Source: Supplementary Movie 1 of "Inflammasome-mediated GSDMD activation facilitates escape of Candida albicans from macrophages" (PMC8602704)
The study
The authors infect mice and cultured macrophages with the fungus Candida albicans, which can grow as single yeast cells or as filaments (hyphae). They test the role of gasdermin D (GSDMD), a host protein that, once cleaved, forms pores in the plasma membrane and drives a lytic cell death called pyroptosis.

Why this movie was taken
It compares live infection of mouse bone marrow-derived macrophages from wild-type (top row) and Gsdmd-/- (bottom row) mice. Wild-type C. albicans, grown as yeast and coated with mouse serum, was added at 10 per macrophage. Left: merge of brightfield and propidium iodide (PI). Right: PI alone. PI (red) is in the medium and cannot cross an intact membrane, so it stains cells that have lost membrane integrity. 20x dry lens, one image every 5 min for 12 h. No clock or scale bar is visible in the frames; the file has more frames than this interval predicts, so time per frame is unsure.

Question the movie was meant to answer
What do the fungus and the macrophages do over time, when and in how many cells does PI signal appear, and do the two macrophage genotypes differ?

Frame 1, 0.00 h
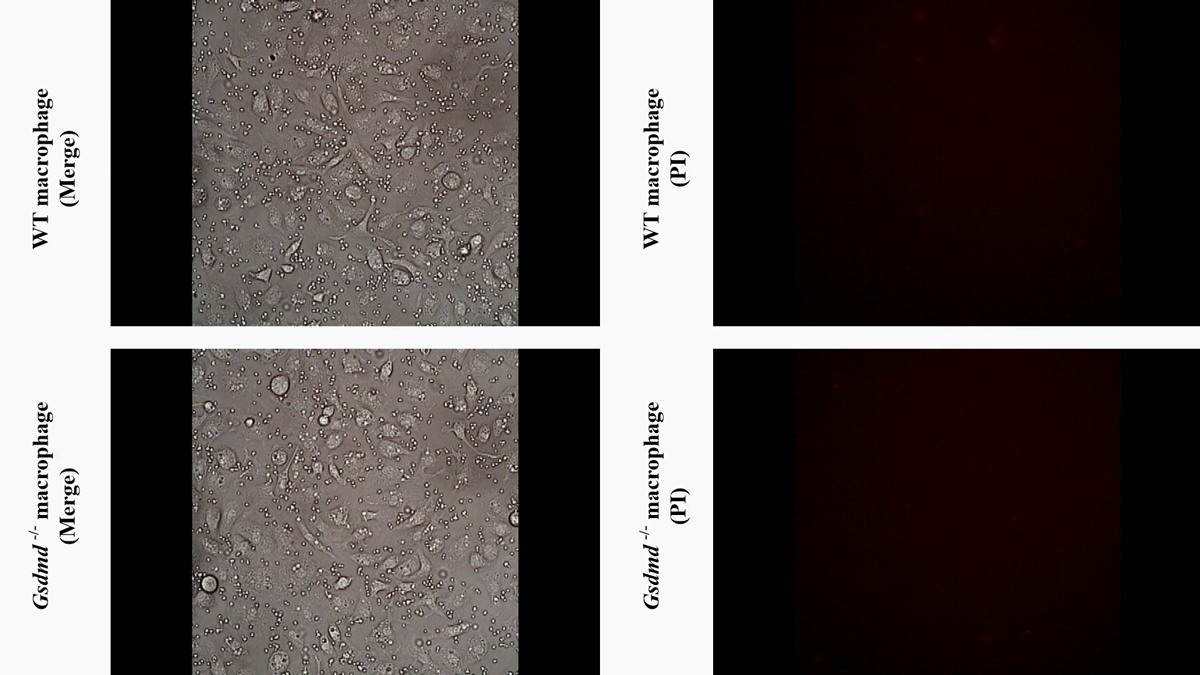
Two living systems meet here: mouse bone marrow-derived macrophages, spread and adherent, and serum-coated Candida albicans, still in its small, round yeast form and scattered over and between them in both genotypes. Macrophages normally bind such yeast through complement and glucan receptors, engulf them and try to kill them in phagosomes. From other work, C. albicans answers with hyphae that stretch and pierce the phagosome, and the toxin candidalysin; the resulting stress can activate NLRP3 and caspase-1, which cleaves GSDMD. Its freed N-terminal part forms plasma membrane pores that can lead to lysis. PI would then reach nucleic acids and fluoresce, so PI reports lost membrane integrity by any route, not pyroptosis alone. Comparing wild-type with Gsdmd-/- cells asks how much of that loss needs GSDMD.

At the start, nearly all macrophages in both rows keep intact membranes: PI is close to background, with only a few faint spots, probably cells or debris damaged before filming. Many cells are flat or elongated, and a few are rounded. No hyphae are evident, and although some yeast lie against macrophages, this resolution cannot separate attached from ingested ones. The two genotypes therefore begin alike, with similar-looking cell and yeast densities, a fair baseline for later differences.

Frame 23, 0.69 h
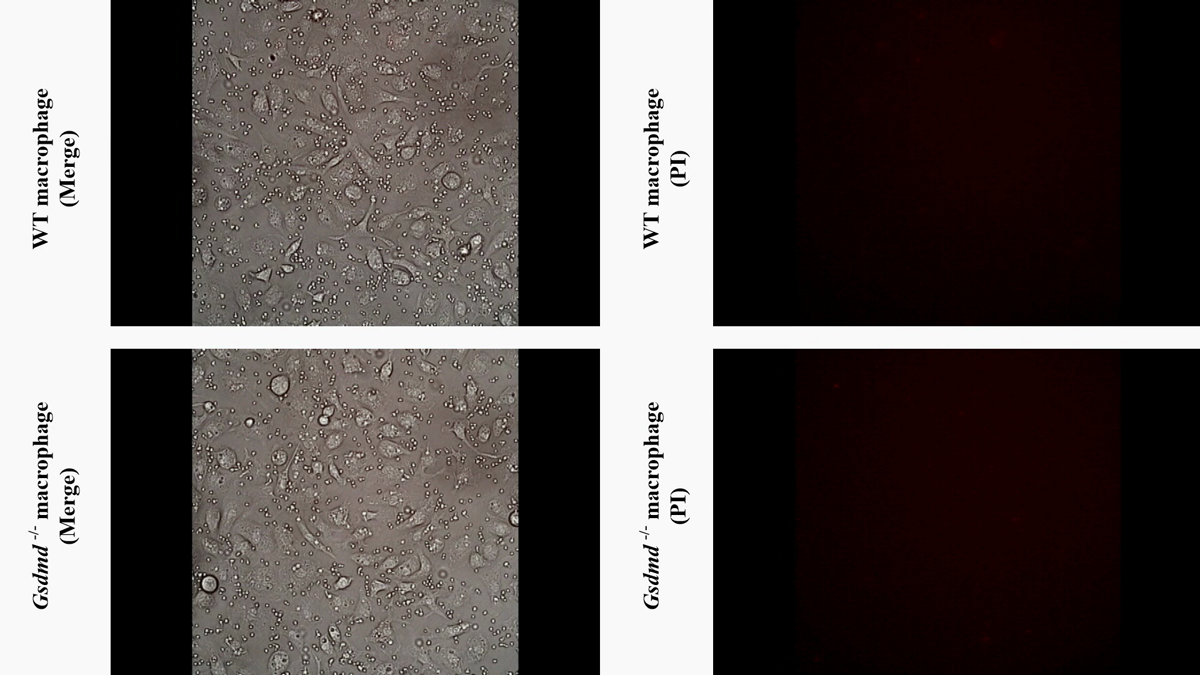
Neither macrophage population can be said to have progressed yet, because both fields still repeat their opening image, down to single yeast and cell edges. The sealed membranes, the few faint PI spots and the round yeast therefore describe one moment soon after the fungus was added, not a stable contact phase. Binding, uptake and cell movement over this interval cannot be judged, and the faint spots fit damage that predates filming.

From other work, serum and 37 °C usually trigger germ tubes within about an hour, and GSDMD pores need inflammasome priming and caspase-1 activation first. Yeast without germ tubes and a silent PI channel are expected at the very start, which is where the biology probably still is, so the label probably runs ahead of the true infection time. The two genotypes still look alike, but this gives no test of GSDMD.

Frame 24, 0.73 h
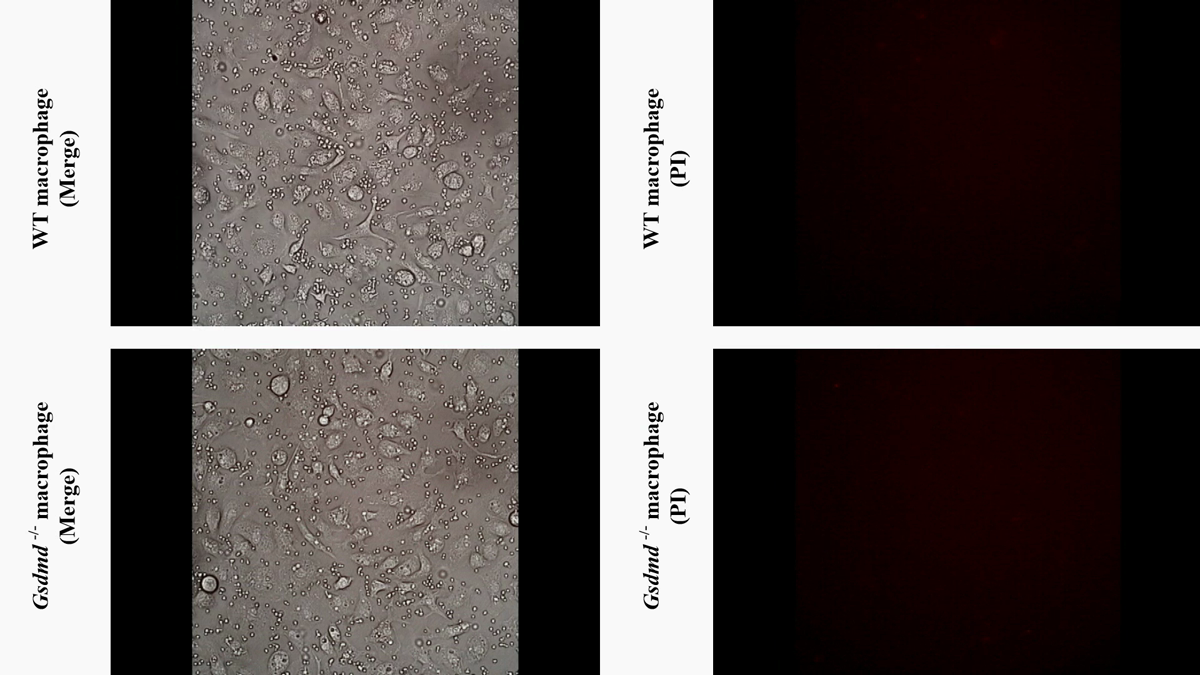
Wild-type macrophages are now actively remodelling and gathering yeast, while their membranes still exclude PI. Several have changed outline or shifted position: a three-armed cell in the lower half has drawn one of its arms out further, and a small angular cell nearby has a tight cluster of yeast against it that was looser before. This fits actin-driven probing and capture of serum-coated yeast, probably with some uptake, though clustering alone cannot prove engulfment. Fungal cells remain round, single or in small groups, without resolvable hyphae.

The Gsdmd-/- field is unchanged, down to individual yeast. Live cells and loose yeast would not stay so fixed while the wild-type field rearranges, so that panel is still repeating its opening image, and the contrast is not a genotype effect. No new PI-positive cell appears in either genotype.

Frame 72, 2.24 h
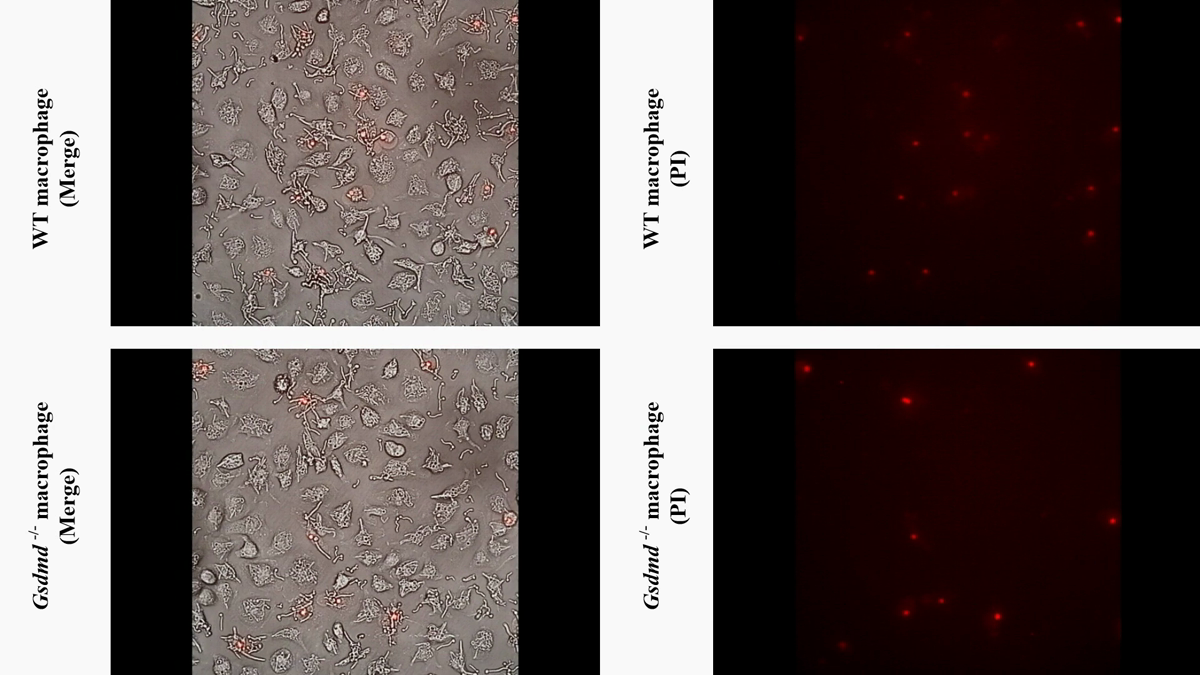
Both macrophage populations have swept up most of the yeast, and the fungus is now growing out as hyphae while the first macrophages lose membrane integrity. Loose yeast fall steeply between about 0.9 and 1.5 h as macrophages become packed with round bodies, which fits complement-assisted phagocytosis. The Gsdmd-/- cells clear yeast much like wild-type, so GSDMD is not needed for uptake. Short filaments appear by about 1.2 h, then lengthen from loaded cells and from yeast left outside. Meanwhile two rounded knockout macrophages divide: one near the left edge splits by about 1.0 h, but another, above the centre, furrows at about 1.3 h and its daughters stay pressed together.

PI is barely detectable at 1.0 to 1.2 h, then accumulates to roughly 15 wild-type and 9 Gsdmd-/- spots, still a minority of cells. Many lie in fungus-laden macrophages bearing hyphae, while heavily loaded neighbours remain sealed, so fungal burden alone does not explain lysis. From about 1.9 h, dying wild-type cells near the centre push out smooth, pale balloons tinted with PI, like the swelling of pyroptotic macrophages (PMC5682879). A smaller balloon between two dying knockout cells warns that this shape does not prove GSDMD pores, and the knockout deaths show a GSDMD-independent route, perhaps hyphal piercing or candidalysin. With one field each, the gap is only suggestive.

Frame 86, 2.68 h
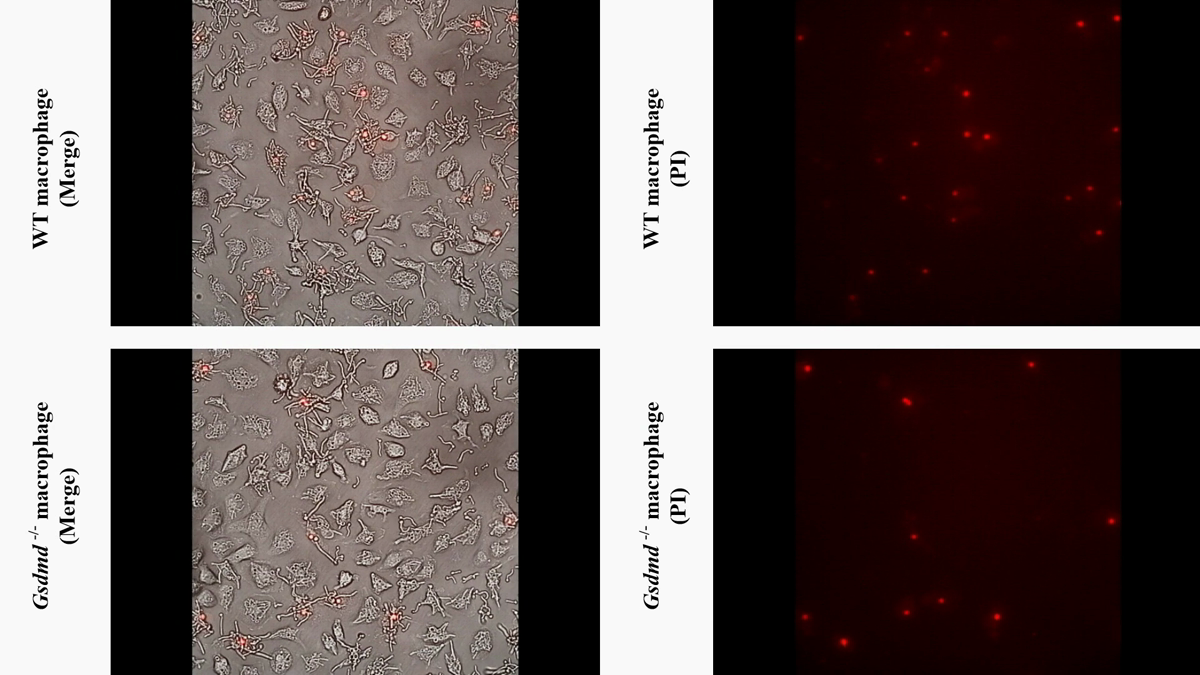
Macrophages are now losing membrane integrity faster in the wild-type field, as hyphae lengthen in both. Wild-type PI-positive spots rise from about 15 to 22, several of the newcomers still faint, while Gsdmd-/- cells go from about 9 to 10 or 11. The new wild-type positives are scattered, mostly in fungus-laden cells, so each macrophage seems to cross its own threshold rather than dying in a spreading wave.

One wild-type cell near the centre goes from a dim, diffuse haze to a compact bright spot within about 0.15 h on the label clock, probably as PI entering the cytoplasm concentrates on nuclear DNA, while its balloons keep a faint tint. A Gsdmd-/- cell near the lower edge brightens as abruptly, so fast PI entry alone does not identify GSDMD pores.

The knockout macrophage that had furrowed above the centre merges back into one rounded cell by 2.30 h, about an hour after cleavage began. In other work, macrophages infected with C. albicans often fail to divide and fuse again, although there hyphae spanned both daughters (PMC3430961), which I cannot see here.

The widening PI gap fits GSDMD speeding early lysis, with hyphal damage or candidalysin possible in the knockout, but one field each keeps this tentative. Most macrophages in both genotypes, many packed with fungus, still exclude PI.

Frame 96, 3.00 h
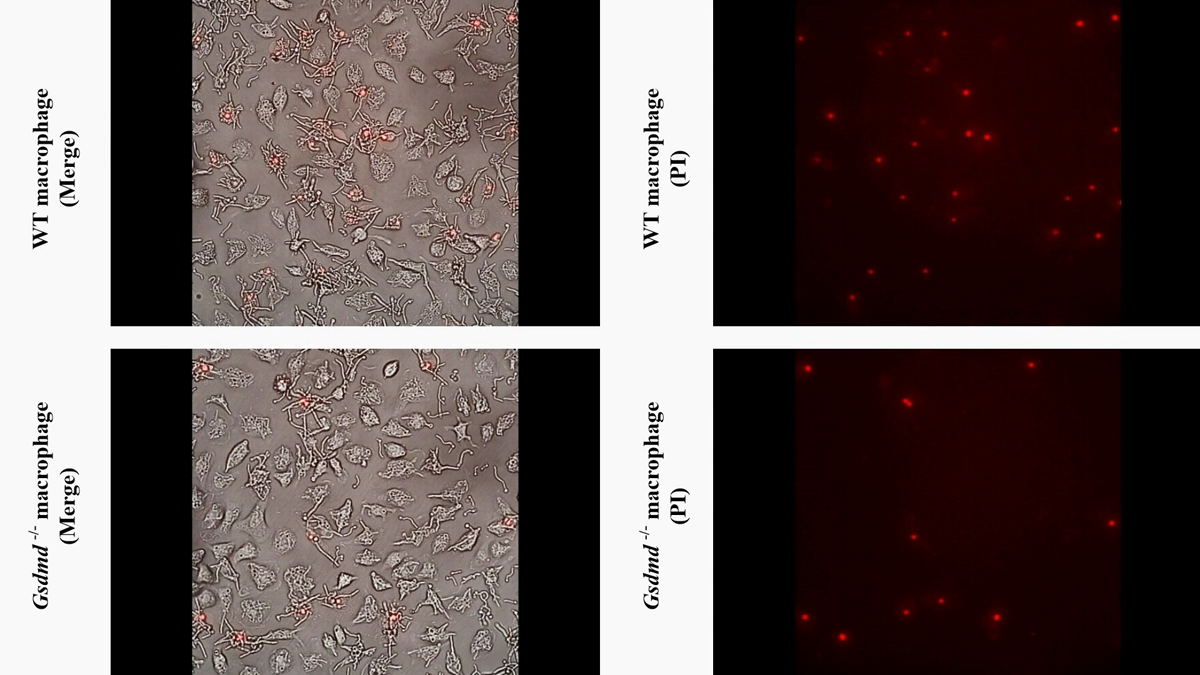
Wild-type macrophages keep losing membrane integrity, while the Gsdmd-/- population holds steady. Wild-type PI-positive cells rise from about 22 to 26 or 27, some still faint, whereas the knockout stays at 10 or 11 with no clear newcomer. Knockout macrophages, many packed with fungus, still shift and change outline, so they are alive rather than merely unstained.

One wild-type cell toward the left edge, bristling with fungal filaments, goes from faint haze to a bright spot over about 0.15 h on the label clock; another toward the lower right follows shortly after. This repeated sequence fits PI entering a leaky cell, then concentrating on nuclear DNA. The new positives remain scattered, again favouring separate cell-by-cell thresholds.

Hyphae extend modestly in both fields, so the knockout's pause is not explained by an obvious failure of fungal growth. GSDMD pores probably drive many of the added wild-type lyses, but so short a lull in one field could be chance.

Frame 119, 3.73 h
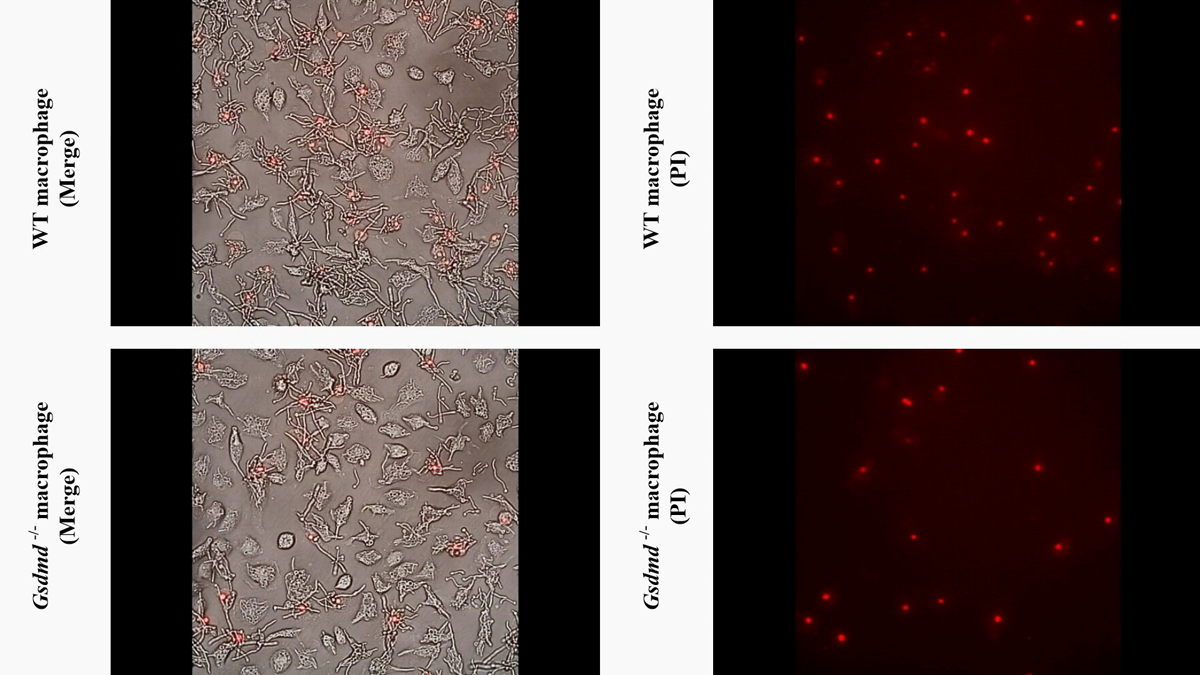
Lysis speeds up again in both genotypes, so the knockout pause I noted at 3.00 h was only a temporary lull. Wild-type PI-positive cells rise from about 26 to about 38, and Gsdmd-/- cells from 10 or 11 to about 16 or 17. Hyphae lengthen and branch into tangles in both fields, and several newly positive knockout macrophages lie among filaments. This fits fungal piercing or candidalysin breaching membranes without GSDMD, though another host death pathway could contribute.

In the knockout, a cell toward the right edge goes from diffuse haze to a bright spot within about 0.1 h on the label clock, while one toward the left takes longer. The haze-to-spot sequence therefore reports membrane failure generally, not GSDMD pores. A few wild-type positives toward the lower right appear close together, perhaps through a shared hyphal tangle, but most remain scattered.

The knockout still has fewer than half as many positive cells, consistent with GSDMD adding to early lysis, while many fungus-laden macrophages still exclude PI.

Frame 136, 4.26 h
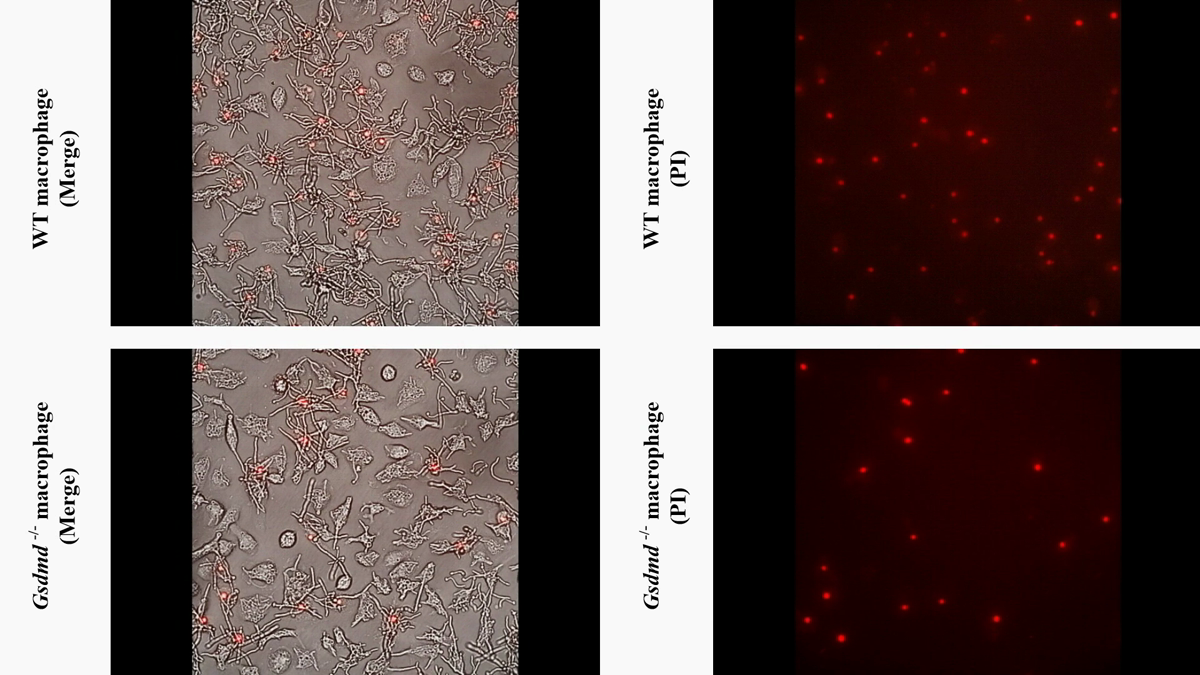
Hyphal growth now outpaces host death: filaments lengthen and interweave in both fields, while new macrophage lysis slows, most clearly in wild-type. Wild-type PI-positive cells rise only from about 38 to 42, some newcomers still hazy, and the knockout goes from about 17 to 18. In the knockout, one cell already hazy at 3.73 h condenses to a bright nuclear-sized spot by about 4.0 h, and another appears near the left edge, both beside filaments.

The wild-type slowdown may mean that the most susceptible macrophages have already lysed, leaving cells with less fungus or weaker inflammasome activation. Even so, filaments cover more of the wild-type field, while the knockout keeps more PI-excluding macrophages in open spaces, some still changing shape. GSDMD-dependent lysis might help hyphae escape, but faster filament growth could equally be killing more cells; this movie cannot yet separate cause from consequence.

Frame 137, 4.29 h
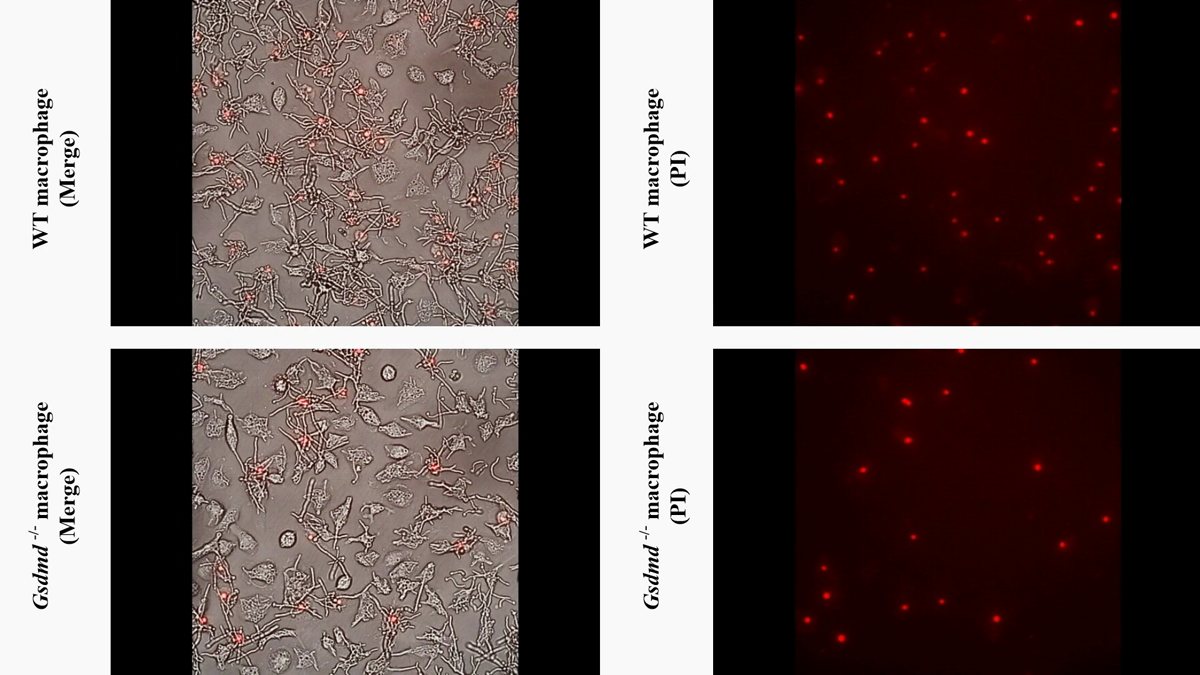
Wild-type macrophages add no unmistakable lysis over this very short step. PI-positive cells stay at about 42, and established nuclei keep their signal, so membrane damage still shows no sign of reversing. A dim cell at the right edge becomes slightly more compact, and faint hazes show among the filaments in the lower middle. These may be macrophages starting to admit PI before it concentrates on nuclear DNA, but they are too weak to count as deaths yet.

Some spread, PI-excluding wild-type macrophages right of centre change outline or position between the hyphae, so surviving cells remain motile. The filament tangles shift slightly, with little measurable growth.

The Gsdmd-/- field is unchanged down to individual cell edges and filaments, although its survivors were moving earlier. It is probably a repeated image, so its steady count of about 18 says nothing about protection from lysis over this interval.

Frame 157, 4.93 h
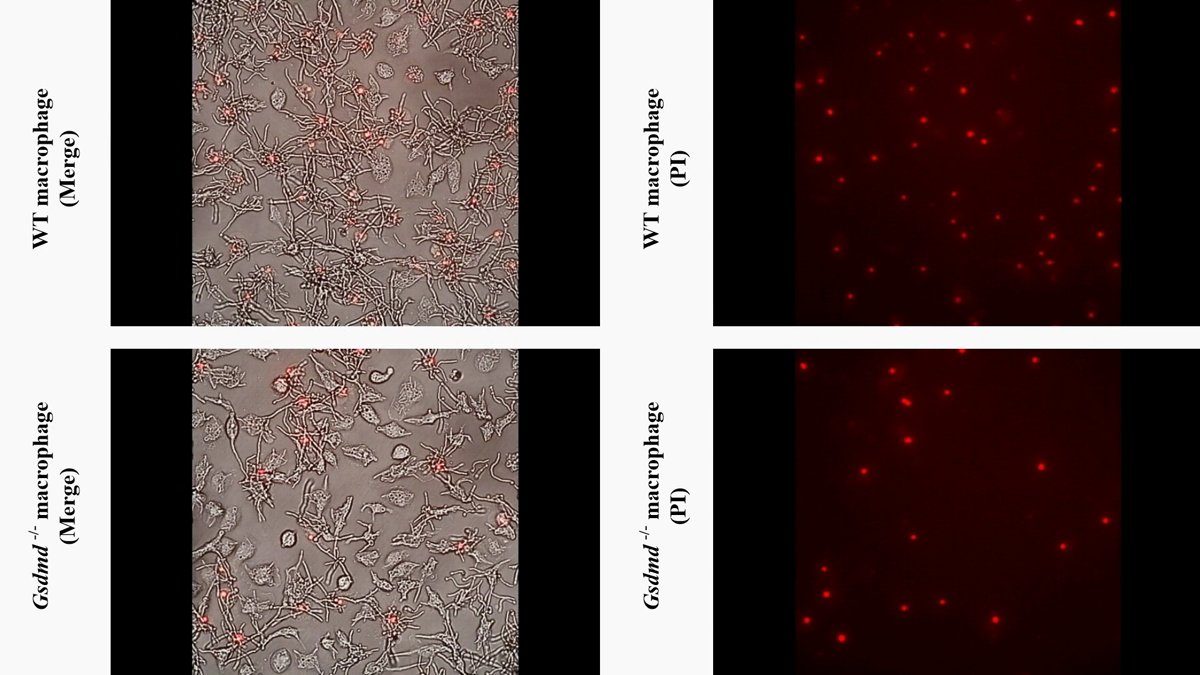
Macrophage lysis continues slowly in both genotypes. Wild-type PI-positive cells rise from about 42 to 46 or 47, and Gsdmd-/- cells from 18 to 19. Two wild-type hazes among the lower filaments become compact spots by about 4.6 h, so the faint signals I was cautious about at 4.29 h were indeed early membrane failure. Fresh diffuse PI right of upper centre by 4.93 h suggests that further cells are starting to leak, at least one of them a rounded macrophage largely outside the hyphal tangle.

The new knockout death, near the upper left, is an irregular, fungus-laden macrophage whose nucleus-sized spot appears at about 4.8 h with a haze beside it. A rounded, fungus-studded macrophage pressed against it changes texture and begins to take up PI only by 4.93 h, after staying round and largely sealed since early in the movie. Rounding therefore did not itself mean lysis; damage from the shared hyphae or toxin is the likelier trigger.

Gsdmd-/- survivors are again moving and reshaping, including a rounded cell that becomes curved, while hyphae extend in both fields. The wild-type excess persists, still consistent with GSDMD-enhanced lysis, but denser wild-type filaments remain a confounder.

